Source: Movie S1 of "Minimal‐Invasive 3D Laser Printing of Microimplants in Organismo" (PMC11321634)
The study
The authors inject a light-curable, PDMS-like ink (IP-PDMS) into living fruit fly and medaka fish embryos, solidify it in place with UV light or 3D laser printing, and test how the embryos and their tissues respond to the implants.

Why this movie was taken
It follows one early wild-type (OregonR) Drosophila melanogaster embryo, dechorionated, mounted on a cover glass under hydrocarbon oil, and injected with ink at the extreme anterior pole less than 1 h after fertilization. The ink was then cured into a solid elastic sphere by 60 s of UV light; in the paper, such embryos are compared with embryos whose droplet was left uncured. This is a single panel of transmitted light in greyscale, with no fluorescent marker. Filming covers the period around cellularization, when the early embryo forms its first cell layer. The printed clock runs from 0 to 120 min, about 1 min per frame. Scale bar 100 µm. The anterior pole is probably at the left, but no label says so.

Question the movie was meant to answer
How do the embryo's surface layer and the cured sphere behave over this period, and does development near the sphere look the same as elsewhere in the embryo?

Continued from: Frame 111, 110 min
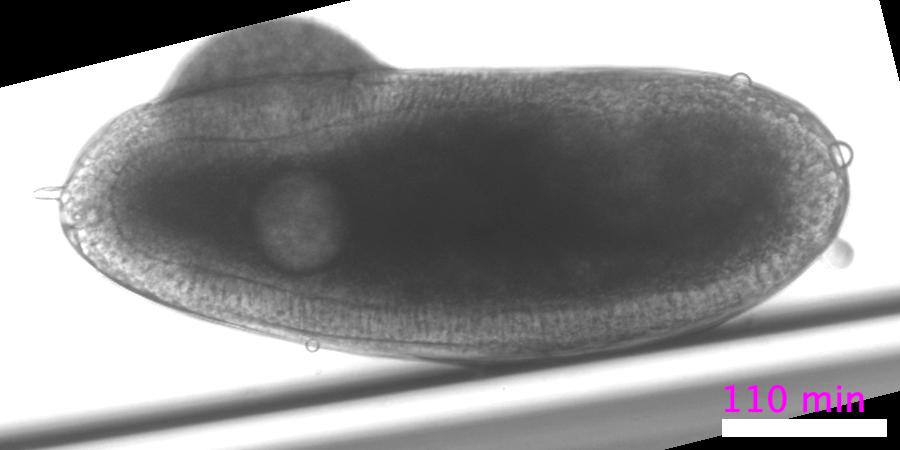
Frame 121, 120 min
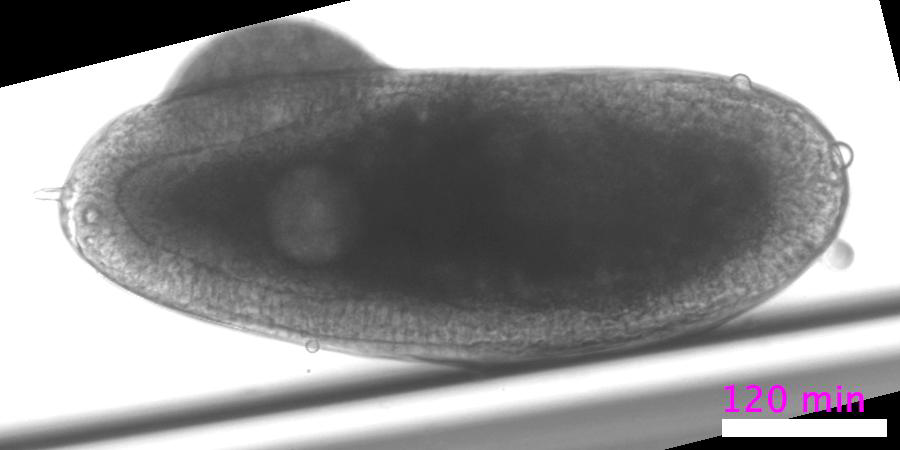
The germband is probably still extending: grainy, less ordered tissue thickens around the posterior pole, the yolk edge there retreats about 10-15 µm, and the dorsal posterior layer broadens. Yolk now presses closest to the surface at mid-dorsal. The pale zone that indented the posterior yolk fades by 117-120 min, perhaps because invaginating tissue moved on or left focus. Lower posterior cells also lose their radial order, as expected if they intercalate or enter the first post-cellularization mitoses, though neither is resolved.

Anteriorly, the late cells approach full height. The basal edge around the tip deepens to about 32 µm by 117 min and then hardly advances, close to the depth at which trunk cells stopped some 30 min earlier; on the lower side it is still 25-27 µm deep. The anterior epithelium is thus continuous and nearly complete, delayed and not missing. One rounded profile persists at the tip, of unknown identity.

The undeformed sphere slows to below 1 µm/min, drifting some 6 µm posteriorly and 3-4 µm toward the upper flank. Over the whole movie it behaves as a passive body in the yolk. Nearby tissue shows no evident lasting damage; subtle cell defects remain untested.

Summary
The early fly embryo first shares one cytoplasm among its nuclei, then encloses them with inward-growing membrane to build an epithelium, which it later folds and stretches. The syncytial cortex smoothed by 12 min, contracted at the posterior pole at 13-14 min and relaxed by 17 min. Flank units then sat about 7 µm apart instead of 9-10 µm, so this was probably mitosis 13 and the trunk entered cycle 14. From 33 to 47 min a second smoothing, with rim thinning and yolk flow, spread from the anterior pole and stopped about 30-40% along the embryo, probably an extra nuclear division there. The trunk furrow front became clear by 65-70 min, advanced at 1-1.5 µm/min and reached about 36 µm at 86 min. The anterior front became readable only at about 90 min and reached 32 µm by 117 min. Meanwhile, from 88-93 min, the posterior layer lost its order, and by 100-120 min the probably dorsal epithelium thinned while tissue thickened posteriorly, fitting gastrulation and germband extension, although no fold was resolved. The undeformed sphere moved back and forth with the yolk, then travelled about 65-70 µm posteriorly after 93 min.

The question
The surface layer cellularizes and then reshapes while the cured sphere stays round and moves passively in the yolk, without visible attachment to the cortex or tearing of it. Development near the sphere is not the same as elsewhere: the anterior cortex probably divides once more than the trunk and cellularizes about 25-30 min later, while the trunk is already deforming. It still forms a continuous epithelium around the pole. The authors' caption likewise describes an additional anterior division and a shift in cellularization onset. Chromosomes are not visible, and curvature, focus and the external droplet limit the comparison. One embryo, without an uninjected, sham-injected or uncured control here, cannot separate the sphere's effect from that of injection or curing light.

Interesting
1. Before the anterior wave, units beside the upper anterior pole were roughly 11-12 µm apart, against about 7 µm in the trunk; afterwards they were 7-8 µm apart. The sphere or injection may have left too few nuclei there, and a low local nuclear-to-cytoplasmic ratio may have permitted one more division, as low-density regions of *shackleton* embryos do [PMC12678481]. Confidence is moderate to high for an extra division, low for its cause. Histone-RFP counts in cured, uncured, UV-only, sham-injected and uninjected embryos would test this.

2. The sphere reversed direction with the 14-17 min contraction and relaxation, turned again around 40 min with the anterior wave, and moved at 4-5 µm/min during the later tissue movements. It probably reports yolk flow; confidence is moderate to high for passive transport, lower for the driving tissue. Tracking yolk granules beside it, and repeating in *twist snail* or germband-extension mutants, would test this.

3. Trunk tissue begins to deform while anterior cells are only about half height. Trunk gastrulation therefore seems not to wait for the anterior layer, and unfinished cells may be pulled by their neighbours. Confidence is high for the delay, low for any mechanical effect. Light-sheet imaging of membrane-labelled cells would show whether late anterior cells form a normal head.

